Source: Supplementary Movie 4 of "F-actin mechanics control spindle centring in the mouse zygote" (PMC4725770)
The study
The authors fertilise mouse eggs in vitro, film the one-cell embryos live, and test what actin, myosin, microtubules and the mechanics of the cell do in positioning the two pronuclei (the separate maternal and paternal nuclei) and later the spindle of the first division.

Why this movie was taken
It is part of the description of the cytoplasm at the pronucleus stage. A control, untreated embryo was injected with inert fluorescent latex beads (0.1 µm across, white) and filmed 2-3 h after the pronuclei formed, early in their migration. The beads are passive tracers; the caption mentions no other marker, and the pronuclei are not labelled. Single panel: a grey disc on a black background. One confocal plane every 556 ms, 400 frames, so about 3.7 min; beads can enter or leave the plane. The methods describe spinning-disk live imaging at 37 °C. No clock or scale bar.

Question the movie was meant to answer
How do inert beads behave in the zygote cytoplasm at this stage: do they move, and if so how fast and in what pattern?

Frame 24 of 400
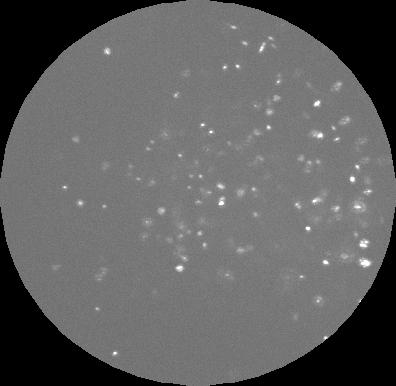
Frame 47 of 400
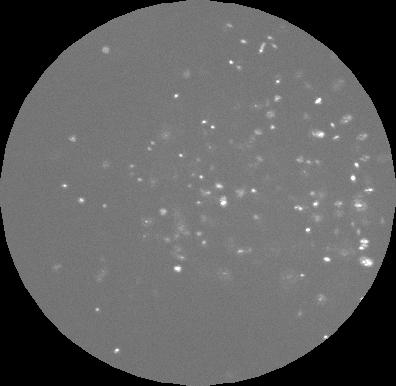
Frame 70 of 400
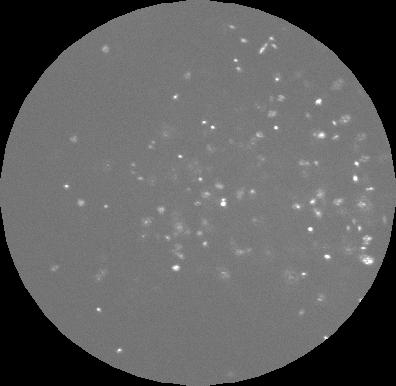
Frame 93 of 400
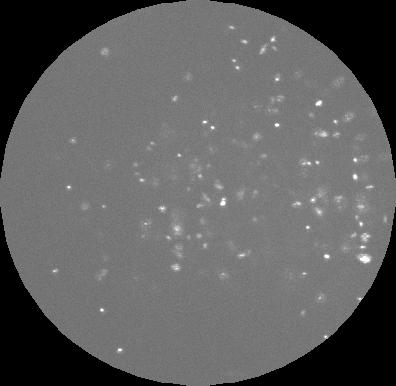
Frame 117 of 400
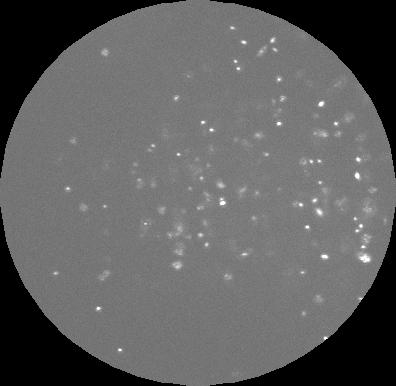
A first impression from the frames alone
Two beads swing together within about 20 s, then stay locked as a pair for about 3 min. In frames 1-35 the two beads lie about 2 µm apart, side by side. By frames 58-70 the line joining them has turned by roughly 70 degrees and the gap has shrunk to about 1.5 µm. From then to frame 400 the sampled frames show nearly the same orientation and a gap of about 1.1-1.6 µm, while the pair shifts as a unit by about 1 µm (read by eye, 75 µm cell assumed). Typical neighbours in this film shift relative to each other by about 1.5 µm, so one large early rearrangement followed by long co-movement is not simple relative diffusion. Inference: the beads became trapped on one structure (a vesicle, an actin patch or a shared pocket), or the local material yielded once and then held. A chance quiet period is possible.

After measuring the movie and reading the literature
One bead runs to its neighbour, then stays
In one mouse zygote an injected bead ran about 2.5 micrometres in 25 seconds to near a second bead, after which the two moved largely but not rigidly together for about 3 minutes; close beads often share motion for a while, and whether anything held these two is untested.

What cannot be tested comes first: nothing but beads is labelled and only one plane is recorded, so no file here can show what pushed or held these two beads. The case is one pair in one embryo.

The event is real. The beads stay distinct and never swap, and the image does not drift. But the swing is the journey of one bead. In 25 s bead A ran 13.8 px almost straight, while bead B moved 3.0 px and three neighbours 1.2-2.8 px. The line between them turned 75°. With an inferred pixel of 0.16-0.19 µm, A covered 2.2-2.6 µm and peaked at 11-13 µm/min, near the paper's 10.55±3.70 µm/min for actin foci, a match that does not prove a cause. Large displacements of 10 px or more in 45 frames occur in 24 of 212 tracks here, against 0 of 118 late in the pronuclear stage and 1 of 105 in mitosis.

The lock is loose. Over 60 frames the relative mean squared displacement is 2.1 px², against 13-15 px² for each bead, but it keeps growing, the angle ranges over 37° and the gap closes from about 7 to 5 px. A rigid common structure is rejected.

Is the hold special? Close beads share motion in this film: with whole-cell motion removed, the relative-to-single ratio for frames 81-240 is 0.41 at 4-11 px and 0.86-0.90 beyond 30 px. The pair, at 0.37, ranks 5th of 19. In 28 of 38 close pairs some 100-frame stretch is as steady as 1.7 px. Against this reading, over the whole hold the pair has the lowest relative motion of 149 pairs within 60 px and the lowest ratio of 7 close pairs, although corrected for separation it is third of 7. Before the run its co-motion was median, 24th and 27th of 46. It also made a joint move in frames 286-326. It was chosen by eye, lies in a quiet patch, and no other pair is equally close for so long.

The best account is a local run of one bead, then ordinary shared motion (about 65%). Loose holding by a soft structure remains open (about 15%); yielding is untested (about 10%). A strict run-then-hold search gives 4 of 76 close pairs here, 0 of 52 and 0 of 26 in the other films.

The paper, in the passages and figures checked, reports only mean bead speeds. Active diffusion in oocytes (PMC7054987) and trap-and-run motion of viral particles (PMC7326962) make this one more instance of known behaviour.

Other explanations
1. Loosely held by one structure (vesicle, actin patch, shared pocket). About 15%. For: lowest relative motion of 149 pairs over frames 81-398; co-motion changes from median before the run (24th and 27th of 46) to lowest after it, though the pair also came closer; shared 5.6-5.8 px move in frames 286-326 while other tracked beads within 45 px moved 1.5-4.5 px. Against: relative MSD keeps growing, 37° angular range, gap shrinks by a third; focus correlation 0.45 raw but 0.11 detrended; frames 326-356 A moves 2.7 px, B 0.9. A rigid common structure is rejected.
2. Local yielding, then holding. About 10%. For: isolated large run, then quiet. Against: neighbours barely moved during it; no force or stiffness readout, so untested.
3. Projection as the whole explanation. About 5%. Focus changes show depth motion, but A's in-plane run is real.
4. Identity swap, stage drift, spliced frames: excluded.
5. Something else: about 5%.

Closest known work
Nearest in system: PMC4725770 (source; passages opened): same film and the idea that moving vesicles drag the fluid; gives mean bead speeds only.
PMC7054987 (passages opened): 0.1 µm beads in prophase I mouse oocytes filmed every 500 ms, vesicle-driven active diffusion; differs in stage and tests directional bias; no two-bead analysis in the passages read.
Nearest in pattern: PMC7326962 (passages opened): viral particles in A549 cells jiggle in traps, hop, and about 3% run directionally; differs in cell, particle and scale (hops about 0.17 µm each second) and is single-particle.
PMC5688094 (passages opened): vesicle and F-actin motions correlate in fly oocytes; no bead pairs.
PMC5680342, PMC2737638: search abstracts only.
Left as new: one described instance of a run followed by shared motion of two beads in a zygote, and the distance dependence of shared bead motion in this film. No new mechanism.

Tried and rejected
Swap, drift, duplicate frames. Rigid link. First comparison had only 8 pairs, mostly wider apart, and ranked this pair lowest in relative motion; longer and shorter windows give mixed ranks, all reported. Tighter co-motion in the late movie (ratio about 0.1) was mainly whole-cell motion: after removing it the ratio is 0.50-0.77 at 4-11 px, so it is not used as support. Selection by eye makes a rank of 1 in 7-19 weak evidence, and windows and pairs overlap.
Side measurement, not pursued: bright-track median MSD at lag 20 is 6.1 px² here, 1.1 late and 0.7 mitosis, against mean steps 0.40, 0.26, 0.29 px. One embryo per stage.

